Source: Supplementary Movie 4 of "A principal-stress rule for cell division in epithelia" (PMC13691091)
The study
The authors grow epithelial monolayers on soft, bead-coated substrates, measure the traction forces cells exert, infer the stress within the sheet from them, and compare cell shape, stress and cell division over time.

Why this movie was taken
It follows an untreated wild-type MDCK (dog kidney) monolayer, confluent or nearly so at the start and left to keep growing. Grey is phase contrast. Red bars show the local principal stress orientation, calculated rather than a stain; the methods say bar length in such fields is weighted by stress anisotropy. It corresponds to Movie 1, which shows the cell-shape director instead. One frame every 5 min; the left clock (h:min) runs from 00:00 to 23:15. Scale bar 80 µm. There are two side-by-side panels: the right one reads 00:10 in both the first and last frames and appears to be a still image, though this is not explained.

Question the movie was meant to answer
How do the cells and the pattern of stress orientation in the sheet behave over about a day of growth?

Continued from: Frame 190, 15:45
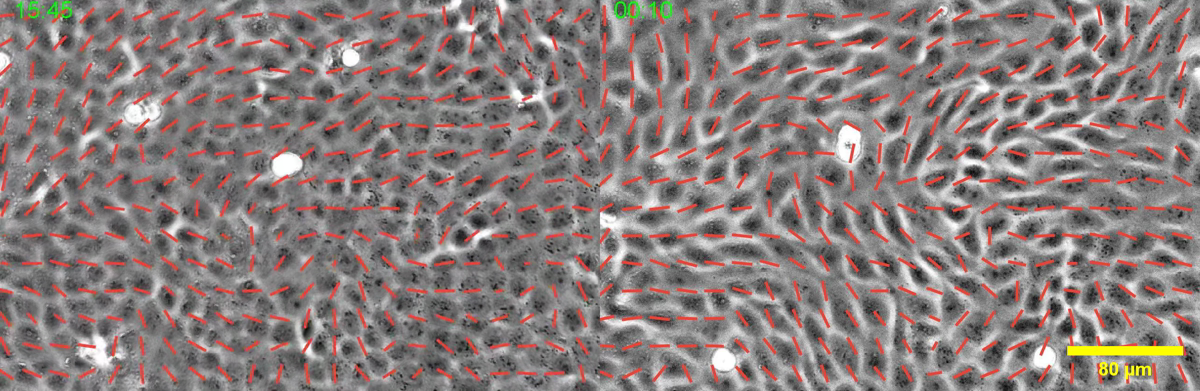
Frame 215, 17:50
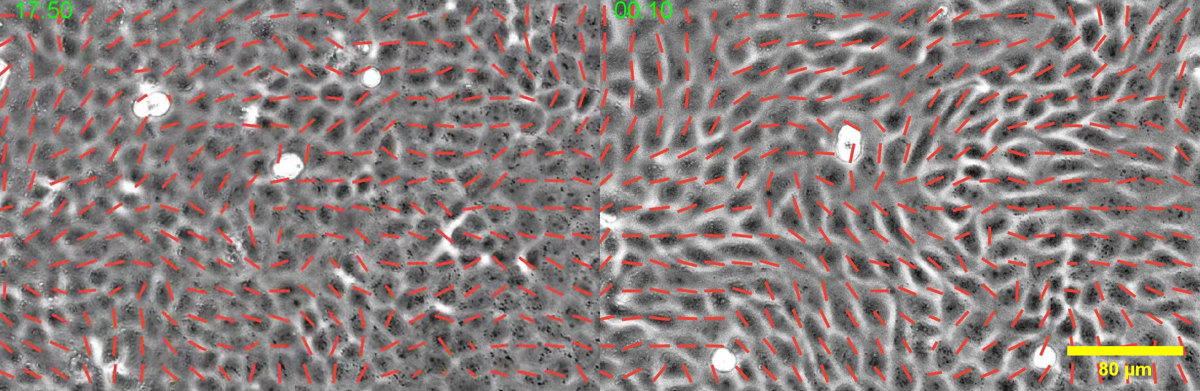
The sheet settles a disordered spot beneath the two extruded bodies at the upper left. Steep, short and sideways stress bars there turn onto the surrounding diagonal between 16:25 and 16:50, and most hold to 17:50. The nearby cells do not elongate to match, so rebalanced pulling is probable. A bright granular cell edge appears there by 16:25 and becomes a string of beads by 17:10, then a single bright patch. Fragmentation or blebbing is plausible. The beads follow the turn, but the earlier granular phase could have contributed.

To the right of the bodies, a compact dark cell rounds within a bright rim by 17:30 and is bright and ragged by 17:50, while stress beside it stays nearly sideways. In the right-hand patch, the lengthening wedge becomes a star of bright borders by 16:25, then separate streaks between dark cells. That fits several divisions or neighbours drawing in around an extruding cell; no body is clearly expelled. The uppermost round cell drifts about 20 µm, supporting loose attachment.

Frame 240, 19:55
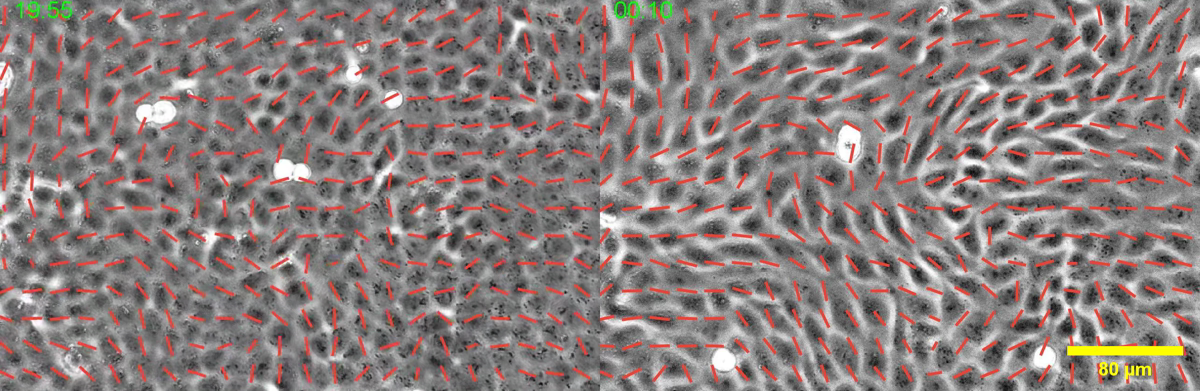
The sheet develops a steep-stress zone below and left of the central loose bodies. Diagonal and sideways axes there turn toward upright mainly between 18:30 and 19:15; most of the lower ones hold, while some upper ones tilt past upright by 19:55. A cell in this zone is beaded and granular by 18:10–18:30 and shows a bright wedge by 18:50, which fades beside a compact dark cell. Here, unlike several earlier cases, the main turn follows the ragged phase, so a division contributing to it is plausible but unproven.

Near the top, the sheet expels another cell. A dark, granular cell blebs by 19:00, is bright and ragged at 19:05–19:15, and from about 19:20 a smooth bright body sits in its place and stays. Between it and the central bodies, sideways axes rotate through upright onto the opposite diagonal, the nearest to the central bodies already upright by 18:40 and those higher up by about 19:05. The turn starts before the ragged phase, so expulsion did not start it, although the cell was already abnormal. Left of this, the ragged cell from 17:50 gives way to a wedge between dark cells.

The central bright oval separates into two lobes by 18:20 and swivels, supporting two loose bodies. Below, another cell stays ragged for over an hour, making death or extrusion more plausible there.

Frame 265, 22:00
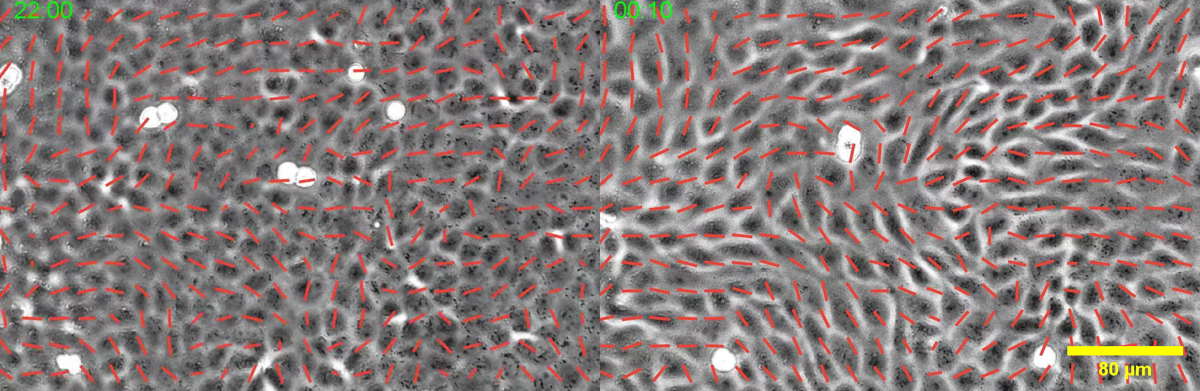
The sheet now expels another cell, near the lower left: a ringed granular cell stays in place until 21:10 and is replaced within one frame, at 21:15, by a compact bright body, which becomes knobbly by 21:30 and irregularly lobed by 22:00. That repeats the abrupt upper-left sequence and favours extrusion, with blebbing of the expelled cell and with neighbours probably closing beneath, as no hole remains.

Below and right of the central loose bodies, short, disagreeing axes turn steep by 20:35 and mostly hold, extending the steep-stress zone upward. A ragged cell at its edge leaves a wedge that fades without an expelled body, so division is likelier there than death. Farther right, a granular cell also leaves a fading wedge; nearby sideways axes turn diagonal mainly after 20:35 and stay so. Division could contribute, though rebalanced pulls remain possible.

Just right of the loose bodies, where stress is nearly sideways, a cell becomes compact and dark by 21:40 and stays so to 22:00 without dividing; it could be rounding for mitosis or being squeezed by its neighbours.

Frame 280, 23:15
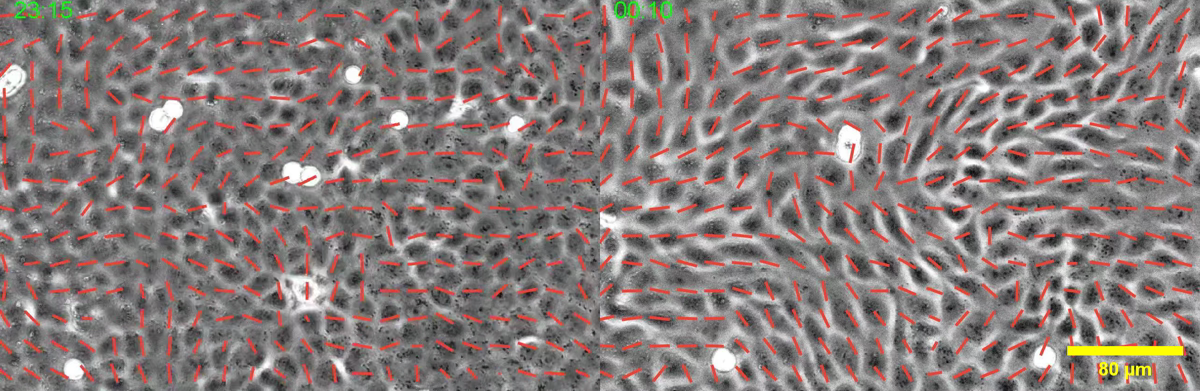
The sheet ends the movie still dividing and shedding cells, while sideways stress re-forms right of the central loose bodies. There, diagonal and steep axes flatten mostly between 22:15 and 22:50, and the neighbouring upright axis turns last, completing its turn by 23:00. Beside this, a compact dark cell rounds within a bright rim, becomes bright and ragged by 22:40, and leaves a narrowing wedge. Much of the flattening precedes the ragged phase and some overlaps it, so division may contribute without being its sole cause.

In the right-hand patch, a cell abruptly shrinks to a dark, bright-edged spindle at 23:05 and is replaced by a bright round body at 23:10, so it is expelled within about ten minutes. In other MDCK work, brief shrinkage with brightened borders precedes extrusion of live cells (PMC12571905).

In the steep-stress zone, an unusually broad cell acquires bright, star-like borders between 23:00 and 23:15, suggesting it or its neighbours are rapidly pulling in; extrusion is plausible, but mitosis is not excluded. Steep stress was already present.

Over the day the sheet crowds and its cells become rounder, yet stress stays locally ordered while its patch boundaries keep shifting.

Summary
MDCK cells contract and crawl, pulling on the substrate through integrins and on one another through cadherin junctions. The stress pattern inferred from those pulls is therefore a collective property of the sheet.

At 00:00 the sheet is confluent, with many elongated cells and stress ordered in patches. A clear division at 00:55–01:30 follows local stress and cell shape. Later, many cells become granular or ragged and leave a bright wedge beside compact dark cells, notably around 07:30–11:00; division is likely, but chromosomes are rarely resolved. Counted nuclei in a fixed area rise from about 125 to 190, roughly 1.5-fold, so the sheet does crowd.

Five cells are probably extruded in view, several within one or two frames: by 07:45 and 19:20 near the top, 14:35 at the upper left, 21:15 at the lower left and 23:10 at the right, without lasting holes. Throughout, patch boundaries shift over tens of minutes, probably as neighbours rebalance their pulls. A sideways band joins by 13:15 and breaks up by 14:55, and a steep zone forms between 18:30 and 19:15.

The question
The sheet changes from elongated to smaller, rounder cells through apparent division, with some extrusion, while stress orientation stays ordered over a few cell widths. The upper-left steep patch and much of the left and right sideways patches persist, whereas the centre and lower right repeatedly reorganise; about half of the measured positions keep a preferred axis all day. The pattern is thus neither fixed nor random.

The movie answers this partly. Its bars are nearly equal in length, so they hide a large change in strength: in Movie 2, the stress map of the same field, median anisotropic stress falls from about 1,640 to 560 Pa·µm by 13:15 and 490 by 23:15. Against the shape director of Movie 1, stress–shape agreement falls from 0.66 to 0.33 at 13:15 and is 0.44 near the end, always well above shifted fields (near 0). Pulls therefore weaken in directionality as the sheet densifies, and their axes keep a looser match to cell shape. One untreated field cannot establish whether stress directs division or division redirects stress.

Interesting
First, stress order outlasts shape order. About 38 µm apart, stress axes still agree late on (0.51 at the start, 0.2–0.3 later), while shape axes almost lose agreement (0.42 to 0.06). I am confident in the measurement, less in the cause, since smoothing in the stress calculation could contribute. Simulated traction fields put through the same calculation, and weakening junctions or myosin, would test this.

Second, some stress turns precede expulsion (13:30–14:20 before 14:35; from 18:30 before the ragged phase at 19:05), while others follow or overlap events (14:35–14:55, 18:30–19:15). Stress may sometimes prime these events, but confidence is low because events overlap and boundaries turn anyway. Aligning many events in time against matched quiet sites, then locally activating RhoA, would test this. Division axes are also unsettled: early pairs lie along sideways stress, but two adjacent pairs around 07:15 at the upper right lie across it. In stretched Xenopus tissue, shape set by tricellular junctions predicts division axis best (PMC6381790).

Third, loose bright bodies occupy three sites at 00:00 and seven at 23:15, and five of the seven form in view, so extrusion really accumulates, four of the five events falling after 14:30. Crowding triggers live-cell extrusion in other MDCK work (PMC12571905), and abrupt shrinkage with bright borders at 07:20 and 23:05 fits it. Confidence is good for the count, moderate for crowding as the cause. Caspase reporters, z-stacks and varied seeding density would test it.

